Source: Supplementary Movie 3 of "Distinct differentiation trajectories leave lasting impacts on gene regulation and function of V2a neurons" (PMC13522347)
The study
The authors differentiate human pluripotent stem cells towards V2a interneurons through two progenitor routes, neurectoderm progenitors (NEP, hindbrain-like) or neuromesodermal progenitors (NMP, spinal cord-like), and compare the resulting cells' gene expression, chromatin and activity.

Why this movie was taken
It is part of the calcium imaging of maturing cultures. Day 19 cells were replated in 96-well plates and matured; this is an NEP-derived culture at day 43 (label "d43 NEP"). The cultures are mixed: V2a neurons plus motor neurons and other interneurons. The cells are loaded with the calcium dye Fluo4-AM, whose fluorescence rises with calcium; the single channel is shown in false colour, apparently black/purple (dim) to yellow/white (bright). No stimulus is described; the activity studied is spontaneous. Single panel, 10x objective, 2 frames per second, 0 to 60 s by the printed clock. No scale bar; the stem cell line is not stated.

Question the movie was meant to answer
Does the calcium signal change over the minute, and if so, where, when, and how are changes in different parts of the field related?

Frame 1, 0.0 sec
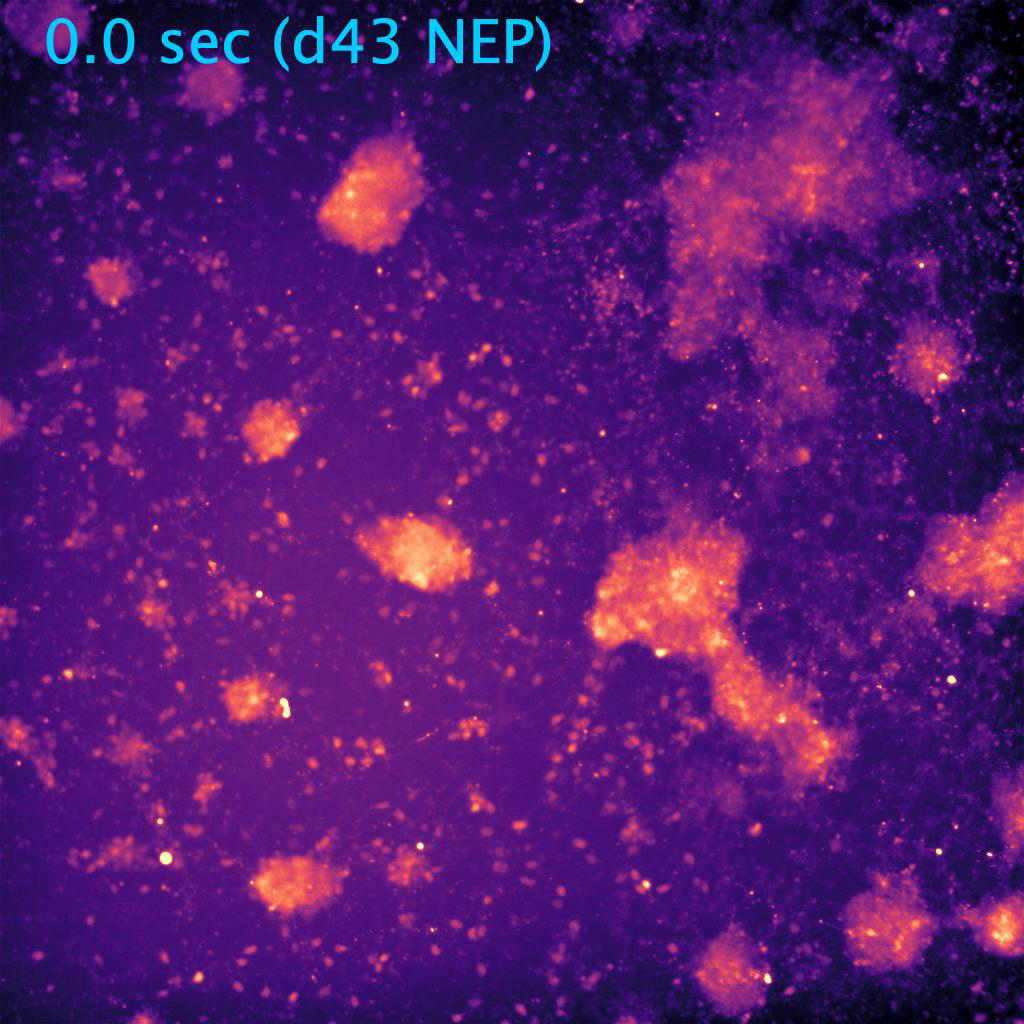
By day 43, this hindbrain-like culture has organised itself into dense clusters of cells, some fused into larger, irregular masses, with single somata and small groups scattered between them. V2a neurons, which are glutamatergic and in the animal help drive breathing and locomotor circuits, share the dish with motor neurons and other interneurons; Fluo-4 does not tell these types apart. When a neuron fires, voltage-gated channels admit calcium, and pumps and exchangers clear it over the following second or so. Where excitatory synapses link enough cells, one burst can recruit others, and in other cultures this produces network-wide calcium events. The movie asks whether such spontaneous activity occurs here, and whether clusters act alone or together.

At this moment the clusters are brighter than the isolated somata, but stacked cells and uneven dye loading would give the same contrast, so brightness alone does not show that they are active. Only a faint thread or two suggests neurites, so most of any wiring between clusters is probably too thin or too dim to resolve. The few very bright, compact spots are probably dying, calcium-overloaded cells or debris. One frame cannot separate rest from mid-burst; at two frames per second, bursts should be detectable, but individual spikes will not.

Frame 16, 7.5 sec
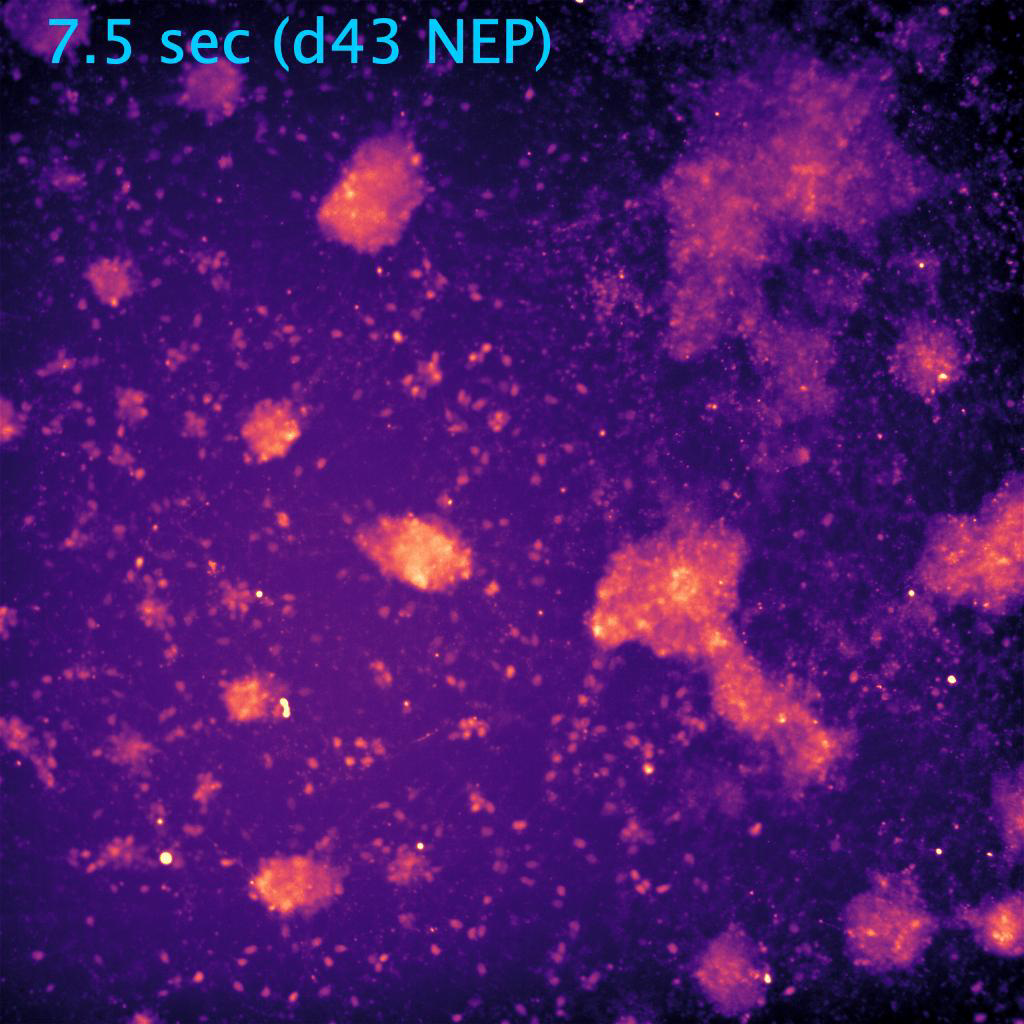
Many cells are now active on their own schedules, but several clusters also share a slow calcium rise. The oval cluster, the cluster beside the persistently bright debris, the lower cluster and the rounded clusters above them climb from about 3 s, peak at 4.5 to 5.5 s, roughly 8 to 13% up, and fall again by 7.5 s. Cell-free background only dims meanwhile, so calcium rather than illumination is changing. The fused mass and the clusters beyond it rise by 2% at most, so this is not culture-wide.

Single cells stand out within and around that rise. A spot in the debris-side cluster is high from 2.5 to 5.5 s, an isolated soma near the oval cluster peaks around 4 s, cells at the oval cluster's margin flare at 5 to 6 s, and other scattered somata follow at 7.5 s. These are probably firing bursts, although store release or glial transients could look similar. Peaks spread over several seconds suggest weak coupling or a common trigger, possibly the start of recording, rather than one sharp network burst.

Some bright spots I called dying cells, including one on the fused mass's lower edge, have dimmed and were probably active cells; others never change.

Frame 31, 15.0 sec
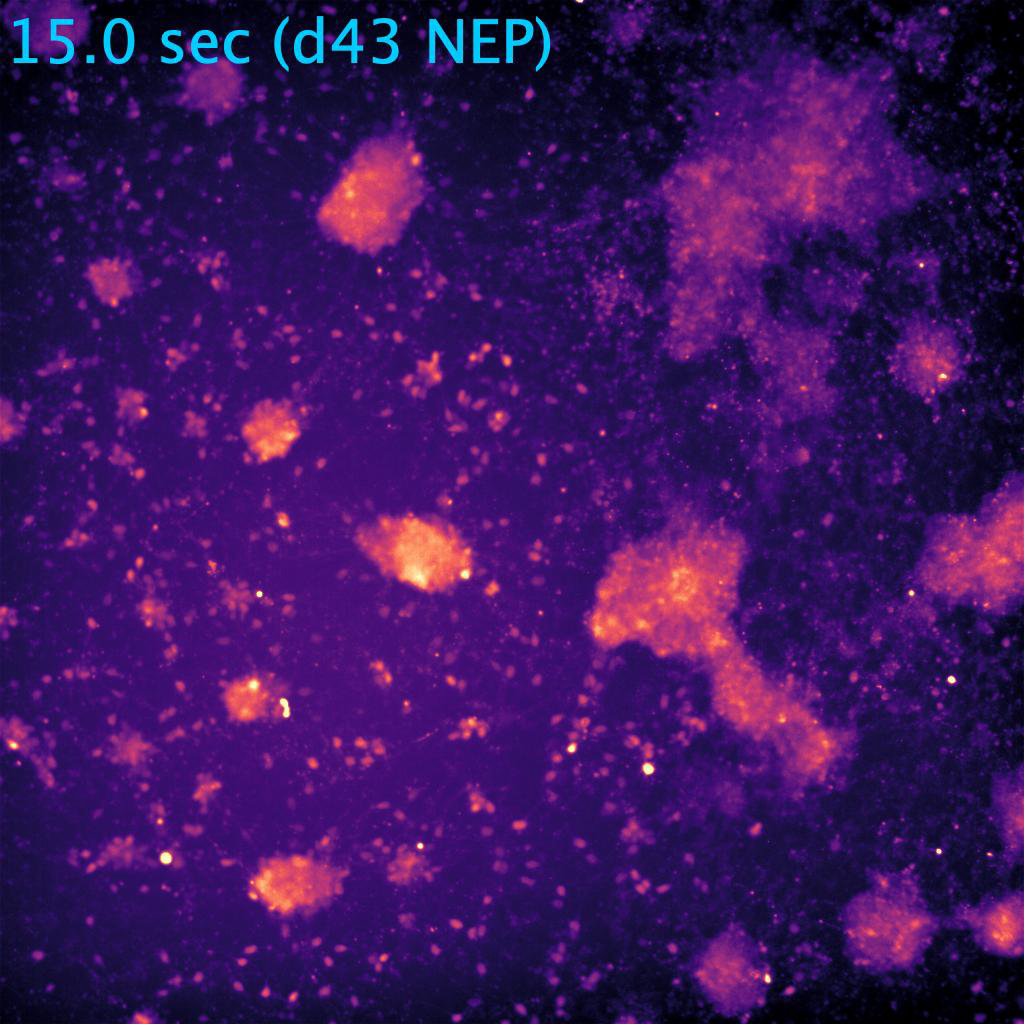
The clusters share a second slow calcium rise, while other cells keep their own timing. The oval cluster, the lower cluster and the cluster beside the debris climb together to a peak at 14 to 15 s, up by about 9 to 10%; the large rounded cluster far above them rises less and peaks near 13.5 s. The oval cluster's margin cell and the debris-side spot, both bright in the first rise, are bright again now. This repeat after roughly 9 s makes weak coupling, or pacemaker-like cells started in step, more likely than chance. The fused mass and the clusters beyond it again do not join.

Other cells are out of phase. Cells in two small groups flanking the lower cluster flare at 8.5 to 9 s, between the shared rises, and have largely cleared by 11 s. A spot on the fused mass's lower edge, bright at the start, flares again at 9 s, and a cell in a loose group does so near 11 s.

Some calcium rises last longer. A soma below the fused mass holds a plateau from about 12 to 15 s, and a neighbour that has climbed slowly since the start becomes very bright by 13 s. Prolonged bursting, slow clearance or a glial transient could explain these.

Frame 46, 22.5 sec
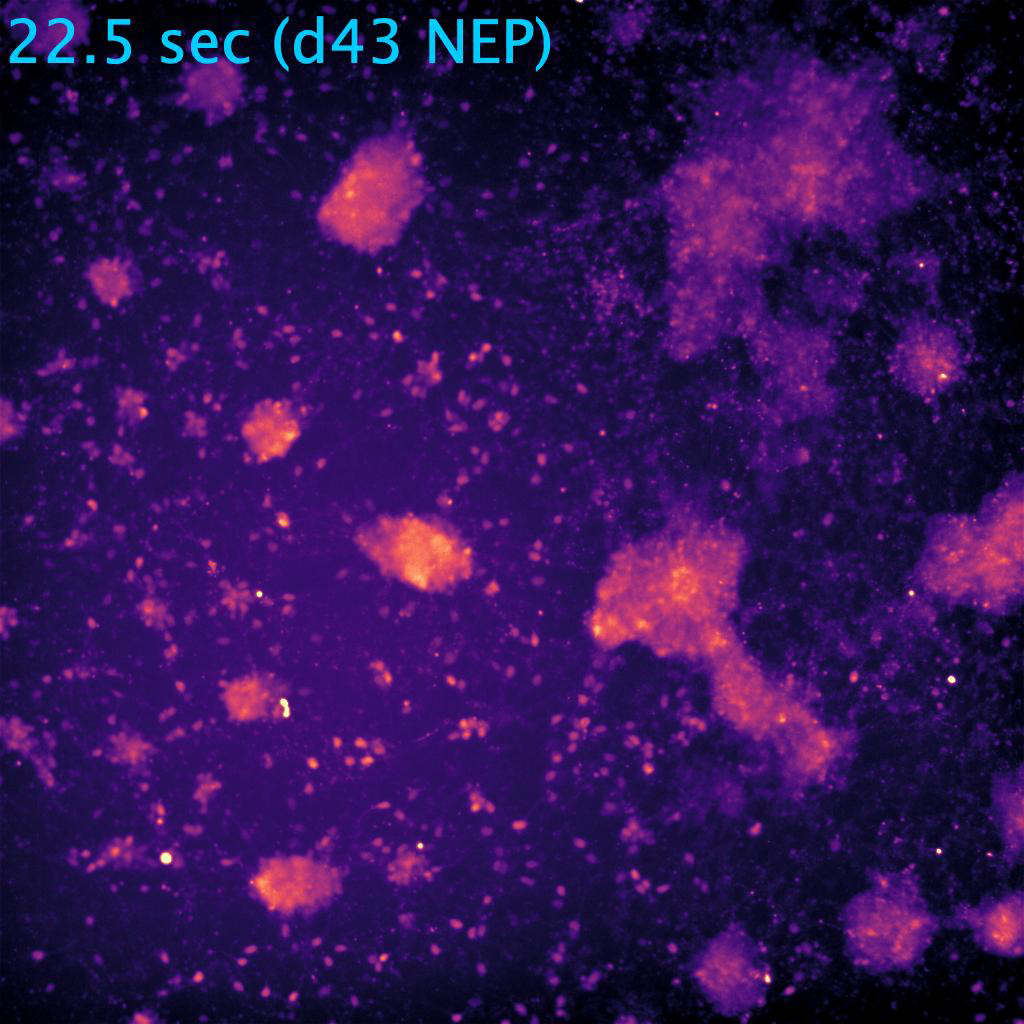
The clusters' shared rise subsides by about 17 s, and cells active around 15 s clear their calcium at very different speeds. The cell at the oval cluster's margin, the bright spot beside the debris and the shorter-lived soma below the fused mass fade between 16 and 18 s, as expected if firing stops and pumps restore resting calcium. Their neighbour below the fused mass stays very bright to 20 s, then dims at 21 s and is near its earlier level by 23 s. That recovery argues against a dying cell. Persistent inward currents or prolonged input could sustain such a plateau, as could a glial transient.

No comparable shared rise follows here: individual clusters have small rises at different times between 18.5 and 21 s. The fused mass's lower edge flares again at 16 s, at the same spot as before and about 7.5 s after its last event; a cell in the group beside the lower cluster is bright at 19 to 20 s, about 10 s after it last fired. An isolated soma instead climbs gradually from about 14 s, peaks near 20 s and is still raised at 22.5 s, a much slower event. So coordination is loose, and the cells' own rhythms differ.

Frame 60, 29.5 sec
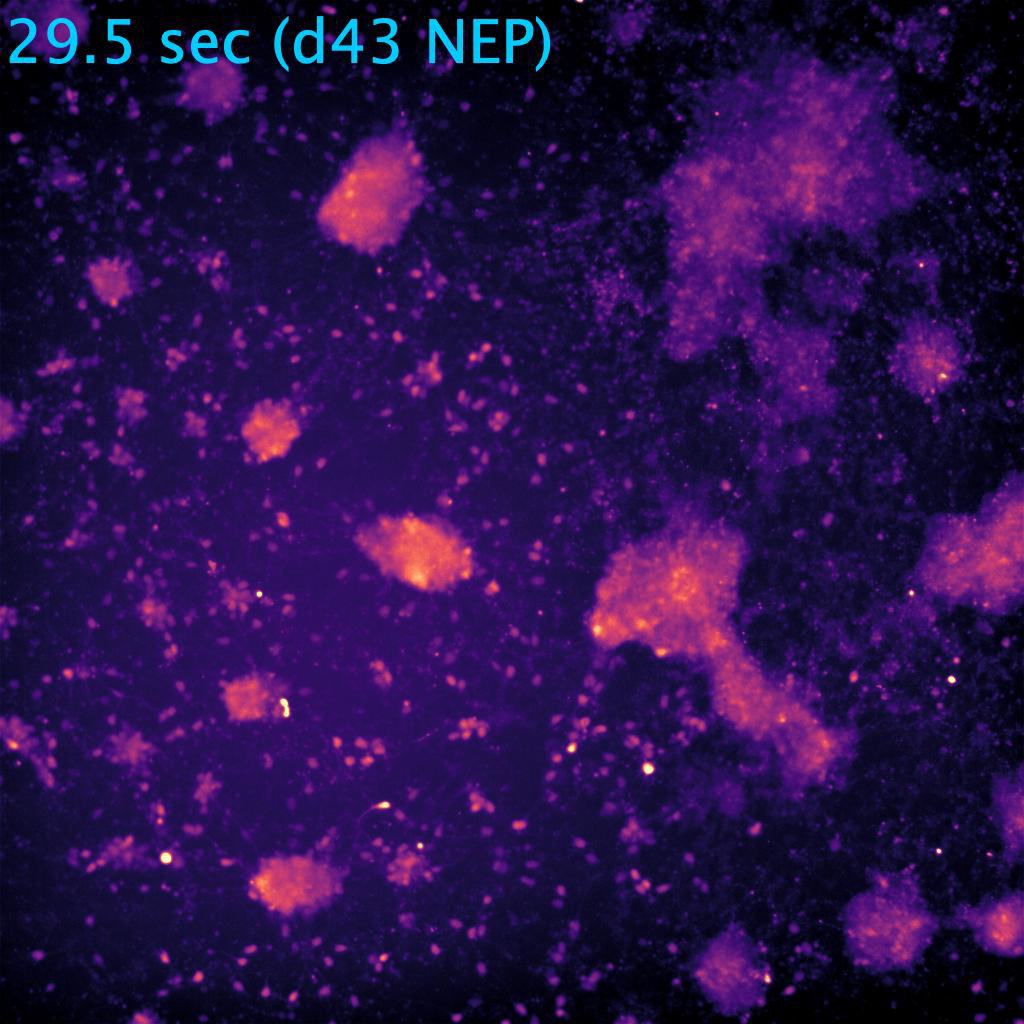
Some cells now hold high calcium for several seconds, and one shows its wiring. A soma near the lower cluster rises slowly from about 22 s, then jumps to strongly bright by 24.5 to 25 s and remains so at 29.5 s; its thin, curved process, directed toward that cluster, also brightens. A single slender process suggests a neuron, probably with depolarisation spreading along it and opening calcium channels, though no target is visible. Below the fused mass, the soma that held a plateau from 12 to 15 s switches on again by 25.5 s, and the longer-lived plateau cell beside it does so by 28.5 s, both still raised. Long bursts therefore recur in the same cells.

Briefer events overlap near 25 s: the oval cluster's margin (23.5 to 25 s), a spot in the cluster beside the debris, and the fused mass's lower edge. The oval, lower and debris-side clusters rise with them, but the large rounded cluster that joined the earlier rises does not. The margin and the debris-side spot have now brightened close together three times, about 10 s apart, which fits weak coupling or similar intrinsic rhythms. The shared activity is looser than before, and no sharp network-wide event appears.

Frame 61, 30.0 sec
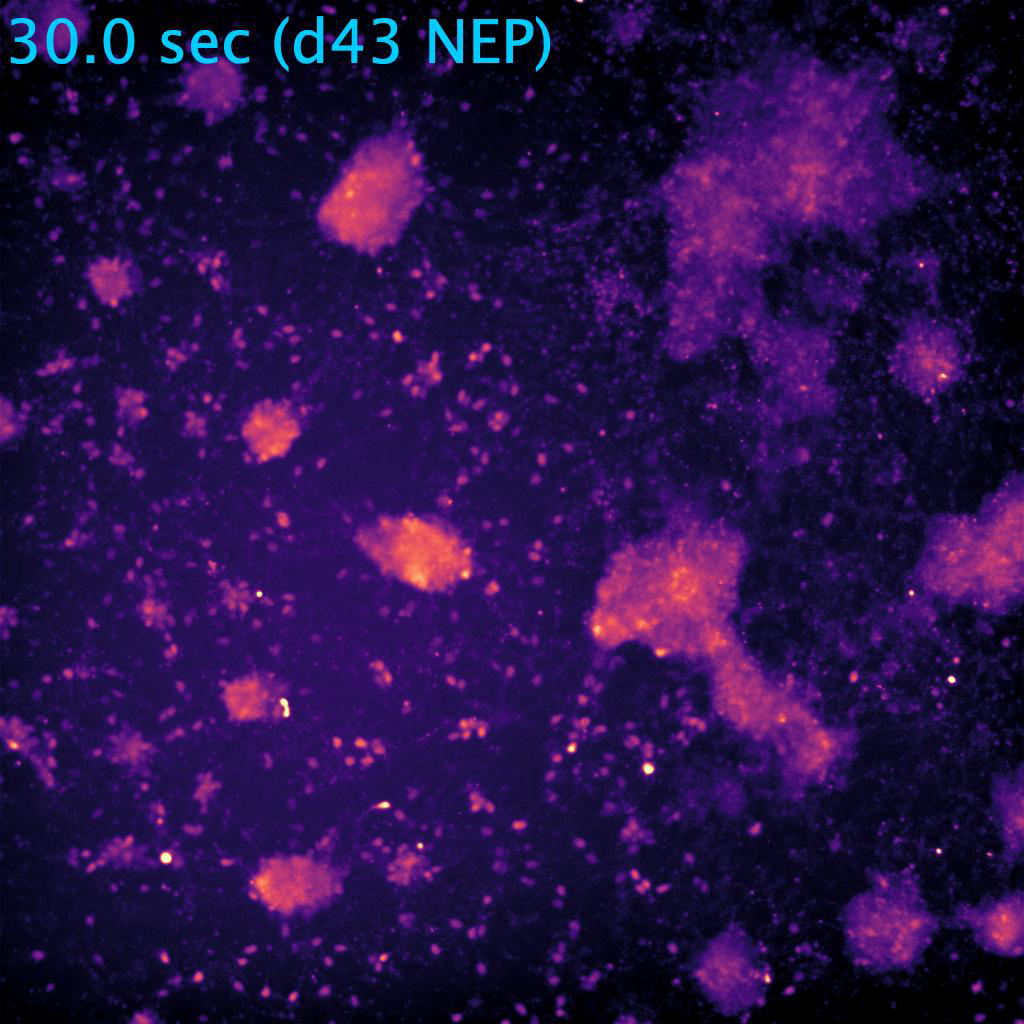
In this half second several separated cells switch on while others hold a plateau. The clearest is an isolated soma in the scattered cells above the oval cluster, which goes from dim to bright between two frames while its immediate neighbours stay unchanged. It also fired earlier, near 5, 8, 19 and 22 s, so it is a repeatedly active cell. Cells in the loose group, in a small group toward the field's edge and in the group between the oval and lower clusters step up too. Rises this fast fit calcium entering through voltage-gated channels as bursts begin. The whole field, background included, dims faster than usual across these frames, so I judge each cell against its surroundings and trust the exact onset less.

The neuron with the curved process stays bright, now for at least 5 s, and both plateau somata below the fused mass remain raised, so calcium entry or release is still balancing clearance in them. The oval cluster's margin brightens clearly, without a matching rise in the cluster beside the debris, which weakens the case for coupling between those two sites. The clusters show no new abrupt shared rise.

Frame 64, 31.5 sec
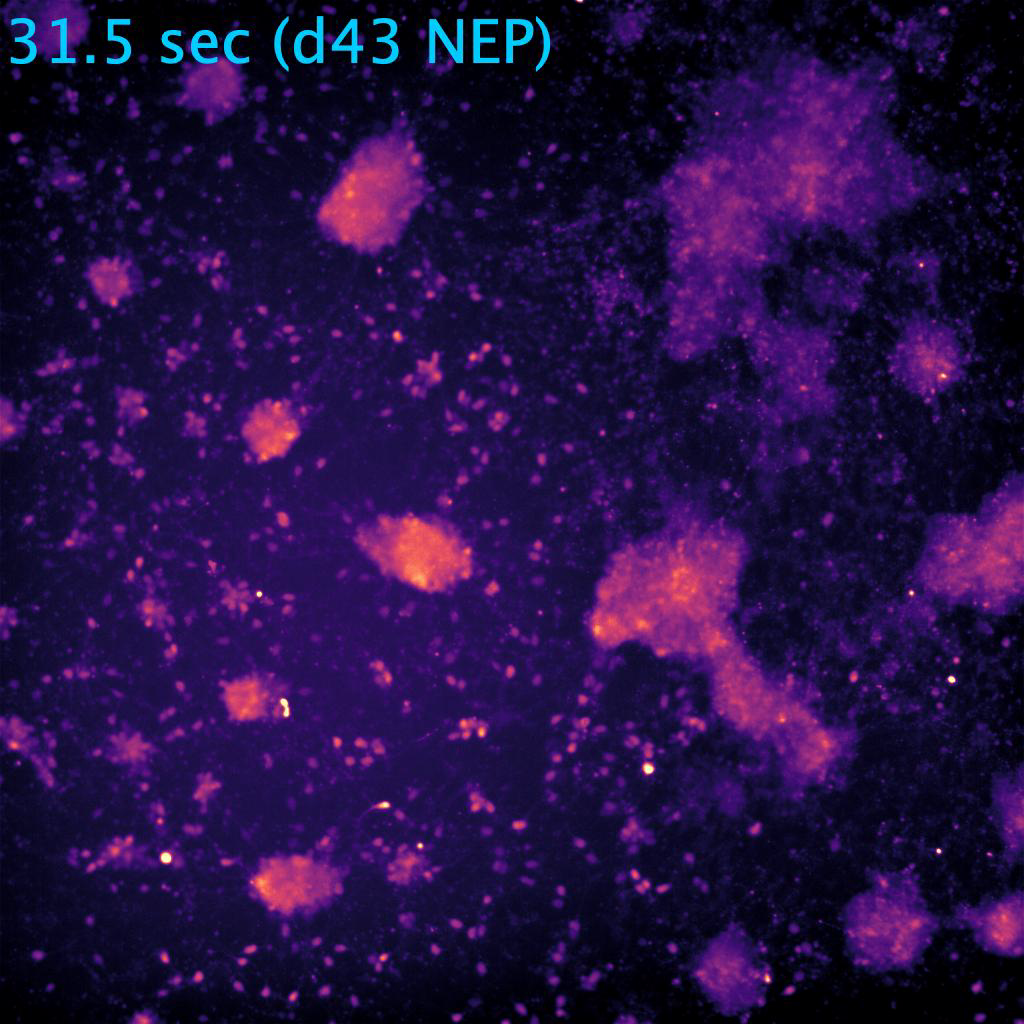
Some active cells are now clearing their calcium as others rise. The shorter-lived plateau soma below the fused mass falls sharply by 30.5 s and is near baseline by 31.5 s, ending a hold of about 5 s, as expected if firing stops and pumps and exchangers catch up; its neighbour stays very bright. The bright spots on the oval cluster's margin and the fused mass's lower edge fade over the same second or so, as does a cell in the group at the field's far edge, on the side of the debris cluster. The margin spot's rise was therefore a brief event rather than flicker, and the cluster beside the debris still shows no match.

Other cells move the opposite way: a cell at the edge of the small rounded cluster above the oval cluster brightens strongly, and one in the small group flanking the lower cluster, on the debris side, is rising. A cell in the group between the oval and lower clusters is also up modestly. This mixture argues against a shared loss of input; independent endings are more plausible. The neuron with the curved process stays bright, now for over 6 s, and the isolated soma above the oval cluster is also still raised.

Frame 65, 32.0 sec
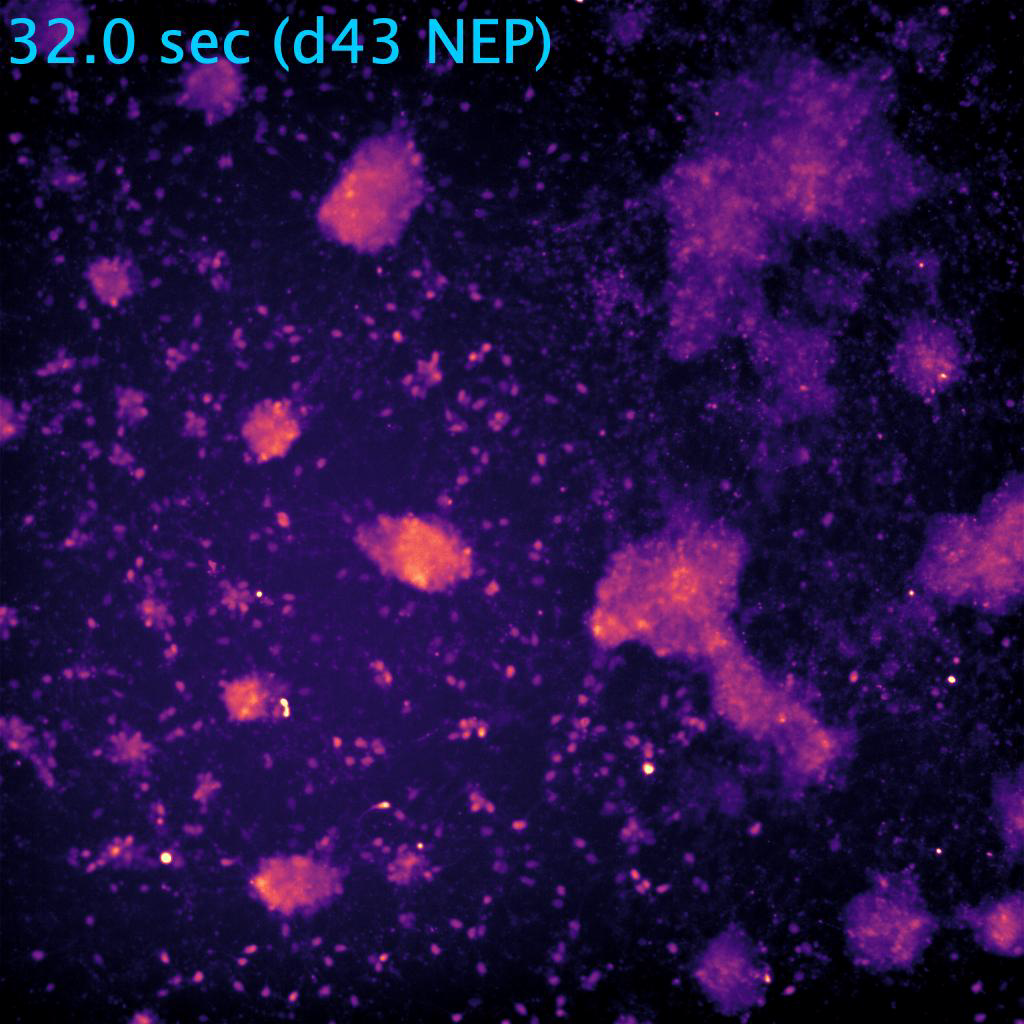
The isolated soma above the oval cluster now begins to clear its calcium. It switched on within half a second at 30 s and stayed raised at 31.5 s, and it is visibly dimmer at 32 s, by more than the field as a whole dims. A fast rise, a hold of about 1.5 s and then a fall fit a short firing burst that has ended, with pumps and exchangers now outpacing entry. Its neighbours do not change with it, so this looks like one cell's own event rather than local spread.

The largest rise in this half second is elsewhere: a cell in the small group flanking the lower cluster, on the debris side, climbs to its peak. It also fired near 8.5 and 23.5 s, so it is another repeatedly active cell, with irregular gaps. One cell clearing while another peaks fits separate schedules better than a common drive.

The neuron with the curved process is still bright after about 7 s, so its sustained calcium entry or release probably continues. The modestly raised cell in the group between the oval and lower clusters holds its level. The clusters show no abrupt shared rise.

